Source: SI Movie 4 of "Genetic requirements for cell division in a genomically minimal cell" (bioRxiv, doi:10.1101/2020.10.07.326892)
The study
The authors use genomically minimized bacteria derived from Mycoplasma mycoides (no cell wall) to ask which genes affect cell shape and division. Cells are filmed in microfluidic chemostats: shallow chambers, about 3 µm deep, sheltered from shear flow and supplied with fresh medium by diffusion from a deeper flow channel.

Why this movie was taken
It follows strain RGD6, which carries the fully minimized genome segment 6 in an otherwise unminimized JCVI-syn1.0 genome, starting from a single small cell in one chamber. Top panel: phase contrast, with the chamber walls visible. Bottom panel: the same field in fluorescence, showing constitutively expressed mCherry, a marker for cytoplasmic protein. Live imaging at 37 °C with a 100x objective; the printed clock runs from 0.0 to 11.5 h over 47 frames, so about 15 min apart if evenly spaced. Scale bar 5 µm. Whether fluorescence display contrast is constant between frames is not stated.

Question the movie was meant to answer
How do cell shape and the distribution of cytoplasmic marker change, if at all, as this strain grows without shear flow?

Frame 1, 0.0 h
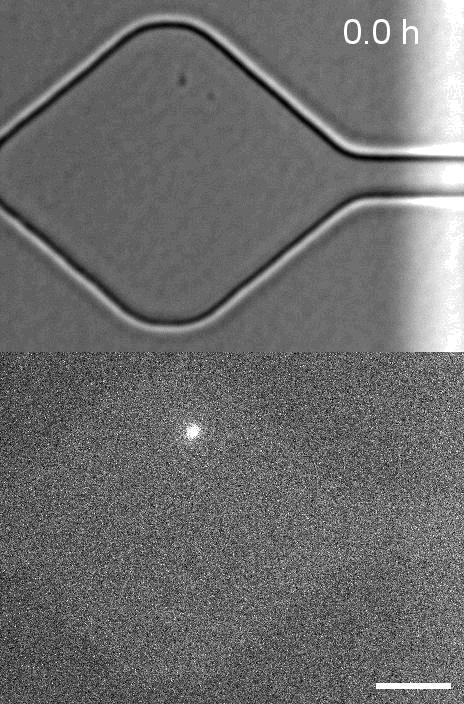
The system is a wall-less bacterium enclosed only by its lipid membrane, so its shape depends on membrane area, cytoplasmic volume, osmotic balance and whatever proteins bend or constrict the membrane. In JCVI-syn1.0, known from other work, growth normally yields small, roughly submicrometre cells that separate as they divide. RGD6 keeps that background but carries the minimized segment 6, so the movie asks whether losing that segment's nonessential genes uncouples growth from division or alters form. The shallow chamber feeds cells by diffusion through its neck and spares them shear, which could otherwise pull apart poorly divided cells and hide a defect. Constitutive mCherry marks the cytoplasm, so a region that excludes it could be a vacuole or medium enclosed by membrane.

At the start, a single small cell appears to hold a compact pool of mCherry, seen as one spot about 1 µm across, a size set partly by optical blur. Phase contrast shows a small dense body close by, slightly offset, perhaps because the cell drifted between exposures. A fainter second speck has no distinct mCherry signal and may be debris or a dim cell. No filament, large vesicle or internal void is resolvable, so any later abnormal form would have to develop during growth here.

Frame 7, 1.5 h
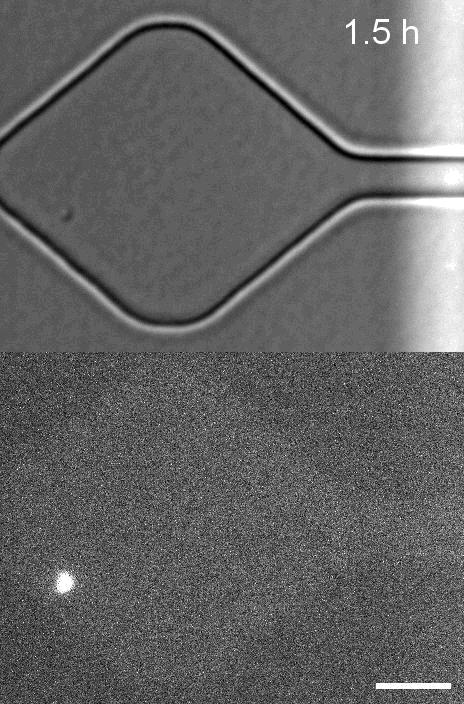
The RGD6 cell is still a free, unattached body that has not visibly produced a separate daughter. It turns up at a different place in the chamber in each exposure, with no consistent direction. A submicrometre particle in 37 °C medium would diffuse tens of micrometres in 15 min, so Brownian motion accounts for this without motility. The mismatch between the cell's phase and mCherry positions persists in varying directions, supporting drift between exposures.

The mCherry pool remains one compact mass. Its dimming and sharpening probably reflect the cell moving through the chamber's depth. At 1.5 h it is brighter, about 1.5 µm across and slightly elongated, perhaps from cytoplasmic growth or an early two-lobed stage, but it was nearly as bright at 0.5 h, so focus, motion or display scaling could explain this. The faint second speck cannot be followed as a lineage. No vesicle, filament or marker-free interior is resolvable yet, so any growth has not visibly altered form.

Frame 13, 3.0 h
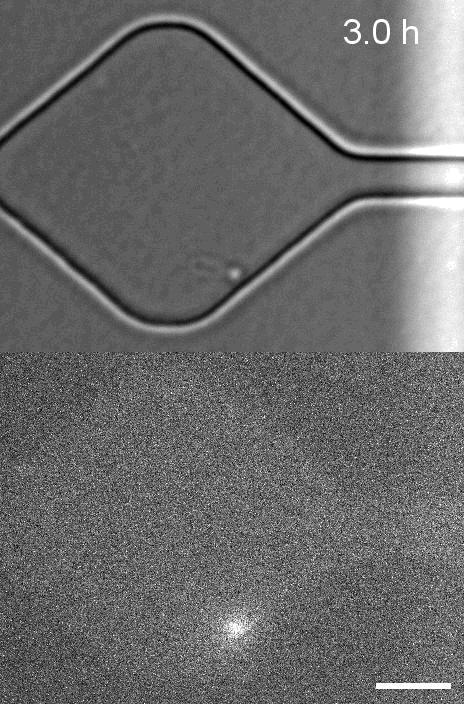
The RGD6 cell already carries a membrane compartment that holds no detectable cytoplasm, so its envelope is outgrowing its cytoplasm before any division is seen. A pale closed loop about 2 µm long lies against the dense body at 2.5 h and again at 2.8 h, pointing a different way each time, and a U-shaped outline about 2.5 µm long trails from it at 3.0 h. An outline that stays with a freely diffusing cell through three exposures, 15 min apart, is almost certainly attached rather than debris.

mCherry stays in one compact pool, round and about 1.3-1.5 µm across at 2.5 and 2.8 h, with none detectable in the loop; the slight elongation at 1.5 h did not progress. Judged against camera noise, total mCherry hardly changed through 1.2 h and is up by only about 1.5-1.8-fold now. JCVI-syn1.0 is known to double in about an hour (PMC6609329), so this founder probably lagged and then grew slowly, although a daughter could have diffused out. The dim, spread signal at 3.0 h reflects defocus, not marker loss. Another particle, dense near the neck at 2.0 h, has no mCherry.

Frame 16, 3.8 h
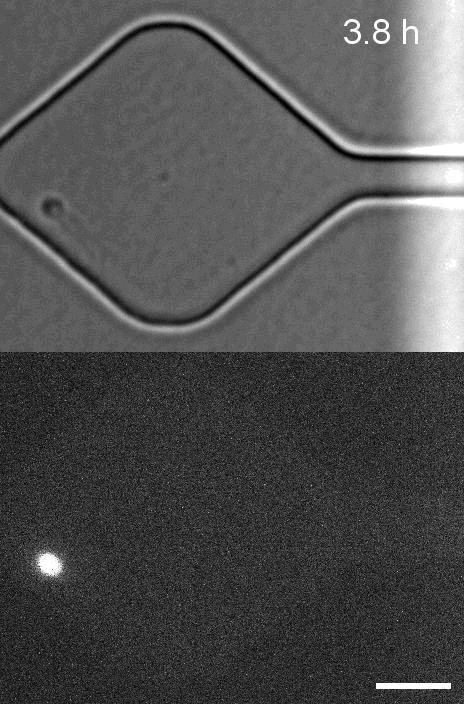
The RGD6 cell is lengthening its cytoplasm-poor membrane compartment, so envelope growth keeps running ahead of what the cytoplasm fills. The attached outline is a tube or flattened sac, not a bare thread: two pale walls about 1 µm apart enclose it, and at 3.5 h they meet in a rounded, closed tip. Measured from the centre of the dense body, the tip lies about 2.5 µm away at 2.8-3.0 h, 4 µm at 3.5 h and 4.5 µm at 3.8 h. It stays attached as the cell crosses the chamber and turns, though the far end is hard to see at 3.2 h.

mCherry remains in one compact, slightly oval pool about 1.8 µm long, while the tube is no brighter than the medium beside it. The tube therefore probably contains medium-like fluid, or too little cytoplasm to detect. Cytoplasm is growing too: against camera noise, total mCherry has roughly doubled since about 2.8-3.0 h, with some uncertainty from focus. The small dark specks elsewhere lack mCherry and are not demonstrable daughters.

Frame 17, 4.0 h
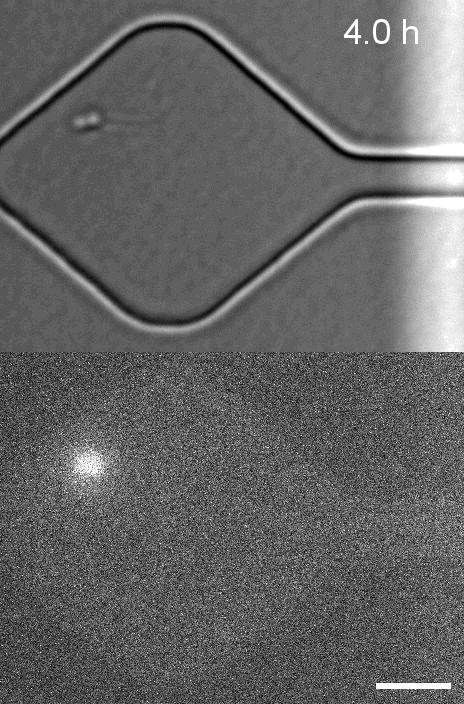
The RGD6 cell keeps its empty tube as it moves about 6 µm across the chamber, and the tube swings to a new angle, as an attached compartment would. It extends just over 4 µm beyond the dense body, giving no clear evidence of growth in these 15 min. Its two parallel walls remain visible, fitting a slender or partly flattened membrane tube rather than a bare filament. No mCherry is detectable inside, although weak signal could be lost in this defocused exposure.

The dense body now looks two-lobed and about 2 µm long in phase contrast. This could be a constriction or a second small compartment, but the body's contrast has also inverted out of focus, and mCherry still forms a single blurred pool, so division is not established. The broader, weaker pool and noisier background suggest defocus with display rescaling, rather than marker loss.

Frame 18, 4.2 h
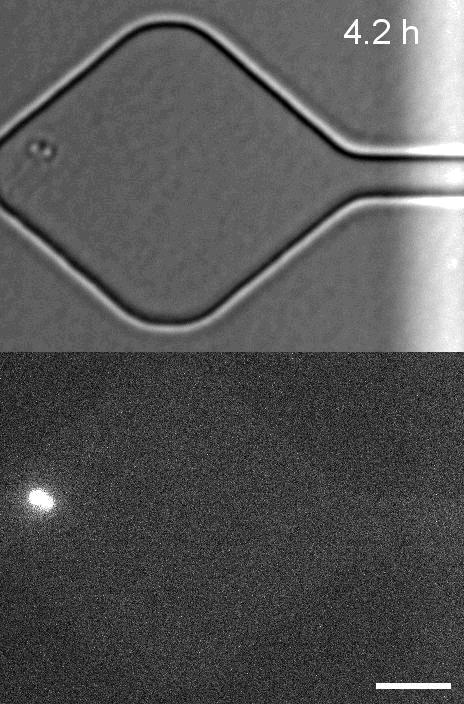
The RGD6 cell now probably holds its cytoplasm in two joined lobes, either a partly constricted cell or two daughters that have not separated. The paired form seen at 4.0 h persists after the cell moves almost 4 µm, turns and changes focus, so a purely optical origin is less likely. The mCherry pool is now oval, roughly 2 by 1.5 µm, with its long axis along the pair. Both lobes therefore probably contain cytoplasm. No dark gap splits the pool, but blur and display saturation could hide a narrow neck, so completed division is not shown.

The empty tube is still attached: two faint walls run from the body toward the nearby chamber wall for about 4 µm, so the compartment has swung round again without visibly changing length. mCherry is not detectable in its outer part. The marker's sharper, brighter signal most likely reflects refocusing, since synthesis could hardly raise it this much in 15 min.

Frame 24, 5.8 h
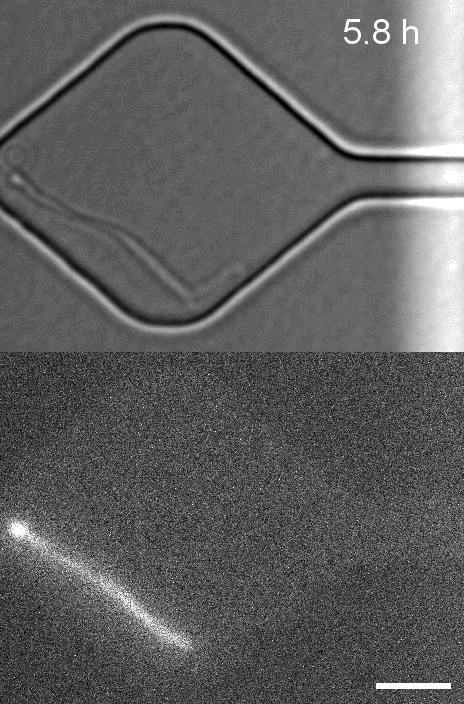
The RGD6 cell becomes a filament capped by cytoplasm-free vesicles, keeping its cytoplasm joined instead of releasing daughters. The empty tube gives way to a round vesicle about 2 µm across beside the body at 4.5 h. From 4.8 h a marker-free compartment sits at each end: a ring about 2 µm across at one, and at the other a loop that appears as a tube about 4 µm long by 5.2 and 5.8 h. Their interiors show no mCherry above the neighbouring medium.

Between them, the mCherry-filled body measures about 3 µm at 4.8 h, 6 µm at 5.2 h, 10.5 µm at 5.5 h and 14.5 µm now. From 5.2 to 5.5 h its length rises by 80% but total mCherry, against camera noise, by only about a tenth, while the larger of two terminal bulbs vanishes. Stored cytoplasm therefore probably flowed into a thinner thread; the smaller bulb remains.

The lobes at 4.2 h now look like parts of one cell, though septa cannot be excluded. JCVI-syn3.0's minimized segment 6 lacks ftsZ and sepF, among other genes (PMC6609329); losing such functions probably lets growth continue without separation.

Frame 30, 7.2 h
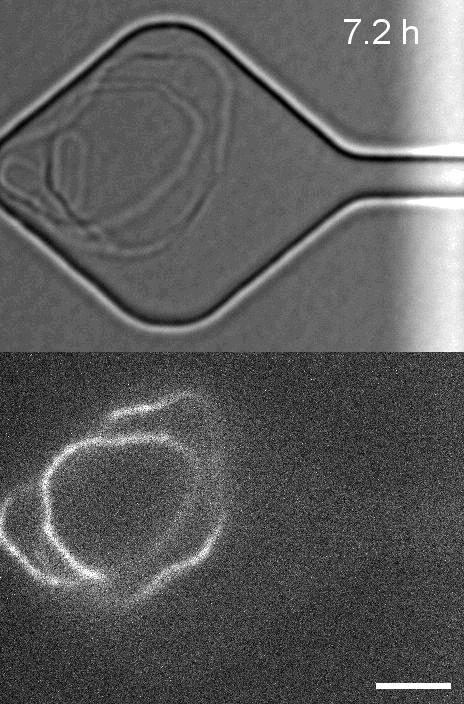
The RGD6 cell is elongating rapidly as a filament and keeps its empty vesicles at the ends, without visibly releasing daughters. Its mCherry-filled thread measures roughly 14 µm at 5.8 h, 20 µm at 6.0 h, 26 µm at 6.2 h, 33 µm at 6.5 h and 44 µm at 6.8 h. Increments that grow with length suggest growth distributed along the thread. From 5.5 to 6.5 h length triples, yet total mCherry, judged against camera noise, rises only about 1.6-fold, so the thread probably also thins as membrane outpaces cytoplasm. The last terminal bulb is still evident at 6.2 h and gone by 6.5 h.

The thread outgrows the chamber and bends into loops, showing a flexible body without a stiff wall. By 7.2 h overlapping strands prevent a reliable length or proof that it is still one cell; dim stretches probably lie out of focus.

The two marker-free compartments persist. One stays rounded, about 2-2.5 µm across, near the closed end of the chamber; the other is a tube running from the opposite thread end at 6.2 and 6.8 h, and by 7.2 h is a closed rod about 5 by 2 µm.

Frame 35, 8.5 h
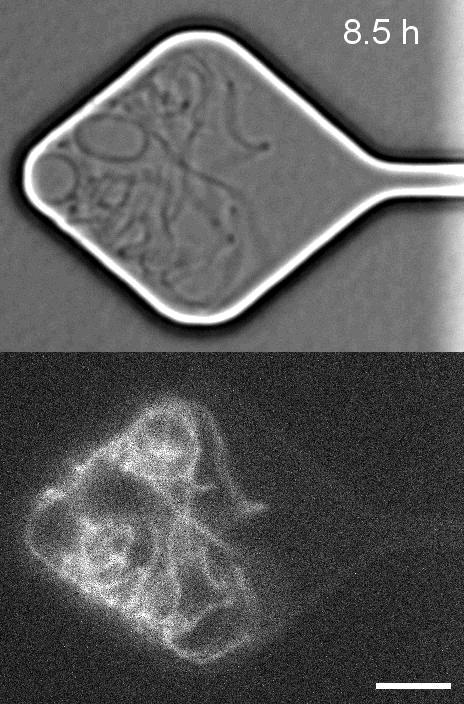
The RGD6 filament keeps growing without visibly releasing small daughters, so added length is packed into an increasingly dense tangle. At 7.2 h its mCherry-filled strands form a few open loops; by 8.5 h they cross and stack through much of the closed half of the chamber, too densely to measure length or prove one continuous cell. Total mCherry, judged against camera noise, nearly triples in that time, close to JCVI-syn1.0's roughly hourly doubling. Strands change course between exposures, as expected of wall-less threads bent by thermal motion and crowding. Free ends are visible, but every filament has two, so breakage is not shown.

The two end vesicles enlarge inside the tangle and can be recognised in each exposure: the rounded one grows from about 2-2.5 to 3 µm across, and the rod swells from about 5 by 2 to 4.8 by 3 µm. Both match gaps in mCherry and probably enclose medium-like fluid, so fluid enters as well as membrane. Their earlier position at the thread ends favours continued attachment, which the tangle now hides. Small dense dots along strands may be local swellings, but focus shifted by 8.5 h, so new beading is uncertain.

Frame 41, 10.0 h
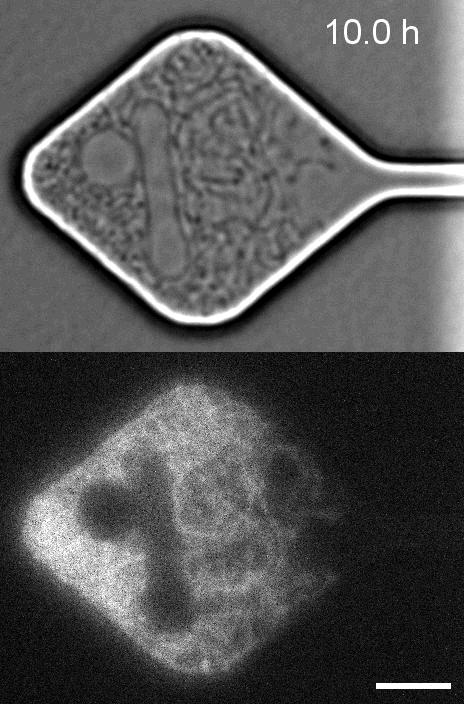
The RGD6 cells keep adding cytoplasm as thread, and their marker-free vesicles go on enlarging. The oval vesicle stays near 5 µm long until 9.0 h, then becomes a rod about 7.5 µm long at 9.2 h, 9.5 µm at 9.5 h and nearly 12 µm by 10.0 h, narrowing from about 3 to 2.2 µm. Crowding could squeeze and align it, but squeezing alone cannot explain its gain: assuming simple shapes, both membrane area and volume roughly double. That hour also sees total mCherry, judged against camera noise, rise about 2.5-fold, so the vesicle's membrane need not grow faster than the cells around it. As it has little cytoplasm to make lipid, lipid probably flows in from connected filament membrane, or smaller vesicles fuse with it, while water and solutes enter. The round vesicle grows only from about 3 to 3.5 µm. Both still largely exclude mCherry, so their contents remain medium-like.

The tangle's edge fluctuates but advances toward the neck, and mCherry merges into a nearly continuous mass at the closed end, where strands can no longer be resolved. Loops persist nearer the neck, with no clear population of separate small cells. The granular texture could be crossing strands or short fragments, so division remains unresolved there.

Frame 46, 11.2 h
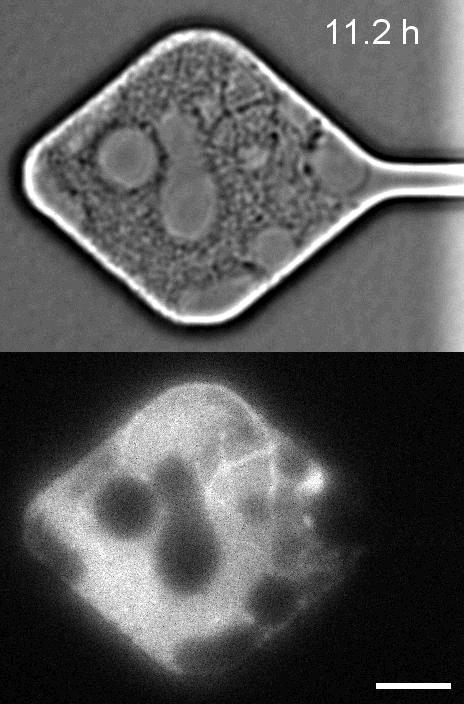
The RGD6 filaments now fill the chamber, and their surplus membrane becomes a crowd of vesicles. The mCherry-filled tangle reaches the neck region by about 10.5-10.8 h. After that, more marker-free compartments become obvious: one flattened against the side wall, a round one about 2.5 µm across beside it, one at the closed end and, by 11.2 h, one over 3 µm across at the neck. Their rapid appearance suggests that existing membrane swells or fuses as fluid enters, rather than being made anew.

The rod vesicle narrows near one end from 10.2 h and looks split at 10.8-11.0 h. At 11.2 h the pieces meet again in a pear shape about 8.6 µm long, so a thin neck or mere contact remains possible. It is shorter and wider, so its earlier elongation was probably partly imposed by crowding.

mCherry sharpens into bright seams and a patch beside dense bodies near the neck, probably cytoplasm squeezed between vesicles or collected in swellings. Nutrient limitation or lysis could contribute, but neither is demonstrated. Individual dividing cells remain unresolved.

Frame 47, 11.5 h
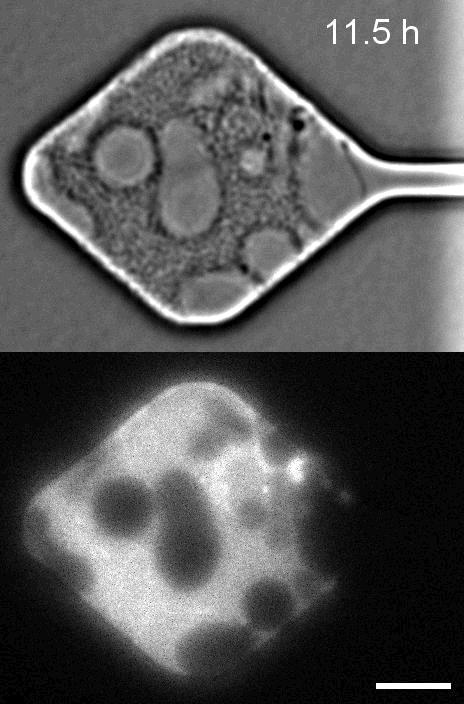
The RGD6 population ends the movie with membrane and fluid still collecting in marker-free compartments. The one at the neck grows from just over 3 µm to about 4 by 5.5 µm as the mCherry-filled tangle draws back from the neck. A thin curved membrane still bounds it on the neck side. That roughly doubles its outline in about 15 min, too fast for new lipid synthesis alone. Fusion with neighbours or inflow from connected membrane could supply it, with fluid entering; alternatively the tangle itself retracts and medium fills the space behind a stretched sheet. Plugging the neck might also slow nutrient supply.

Growth is selective: the round vesicle stays near 4 µm, wider than the chamber is deep, so it is probably flattened between floor and roof. The pear-shaped vesicle shortens slightly to 8 µm as its waist widens, favouring a connected compartment, although two pressed vesicles remain possible.

The sharp mCherry seams dissolve into a broader patch, so they were probably transient cytoplasm-rich folds, while the patch near the neck persists. Overall, the founder became filaments and marker-free vesicles; divisions within the tangle remain unresolved.

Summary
RGD6 has no wall, so its form reflects the balance between membrane, cytoplasm and whatever proteins constrict or shape the envelope. A single compact mCherry-filled cell was the only distinct fluorescent body through about 4.2 h, with no demonstrable daughters. From 2.5 h it carried an attached, marker-free membrane loop, which became a tube about 4 µm long by 3.5-4.2 h, when the body looked two-lobed but not separated. From 4.8 h cytoplasm extended into a filament with a marker-free vesicle at each end, about 14 µm long at 5.8 h and 44 µm at 6.8 h, with growth probably distributed along its length. The flexible filament looped and tangled by 8.5 h, while the end vesicles enlarged to 3-5 µm among the strands. By 11.5 h the mass filled most of the chamber, with more vesicles and the longest still about 8 µm, after nearly 12 µm at 10.0 h. Growth therefore continued without visible release of small cells, probably because minimized segment 6 lacks division and membrane functions, including ftsZ and sepF (PMC6609329), and membrane area outran cytoplasmic volume.

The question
Both change strongly. The cell goes from a compact body with an empty appendage (2.5-4.2 h) to a long filament with vesicles at its ends (4.8-6.8 h), then a tangle with large vesicles (8.5-11.5 h). mCherry goes from one pool to a thread, then a near-continuous mass interrupted by vesicles that largely exclude it, and was undetectable in the appendage and end vesicles when they first appeared. The movie answers clearly for overall shape and marker distribution, but only partly for division: strands overlap after about 7.2 h, so breakage, septa or small cells could be hidden. Each frame appears to be rescaled to its brightest region, so displayed brightness cannot be compared; judged against camera noise, total mCherry rises roughly a thousandfold, doubling in about an hour or less from 7 h on. In the study's companion movies, JCVI-syn1.0 grows as small, mostly separate cells in a similar chamber, while another RGD6 field forms rounded bodies and a large vesicle, so filamentation is one outcome for this strain, not the only one. One chamber without a flow comparison cannot show the effect of shear or which gene is responsible.

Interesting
1. Empty membrane precedes the filament: a marker-free loop is attached from 2.5 h, more than 2 h before cytoplasm elongates, and marker-free vesicles then sit at both filament ends. Membrane may be supplied faster than cytoplasm can fill it. The attachment is fairly sure; the cause is a guess. Test with a membrane dye and with lipid supply varied.

2. mCherry-filled length rises by 80% between 5.2 and 5.5 h while total mCherry rises only about a tenth and a terminal bulb vanishes. Cytoplasm may flow from the bulb into a thinner thread. Moderately sure; unfolding, saturation and focus contribute. Test with mCherry photobleaching along the thread and faster imaging.

3. The compartment at the neck roughly doubles its outline from 11.2 to 11.5 h, beside a very bright mCherry patch and dense bodies. Fusion, lipid inflow or retraction of the tangle could explain it, and the patch could be cytoplasm-rich folds or condensed dying cells. The enlargement is fairly sure; the causes are not. Test with a membrane-impermeant fluorescent tracer in the medium, viability dyes and confocal stacks.

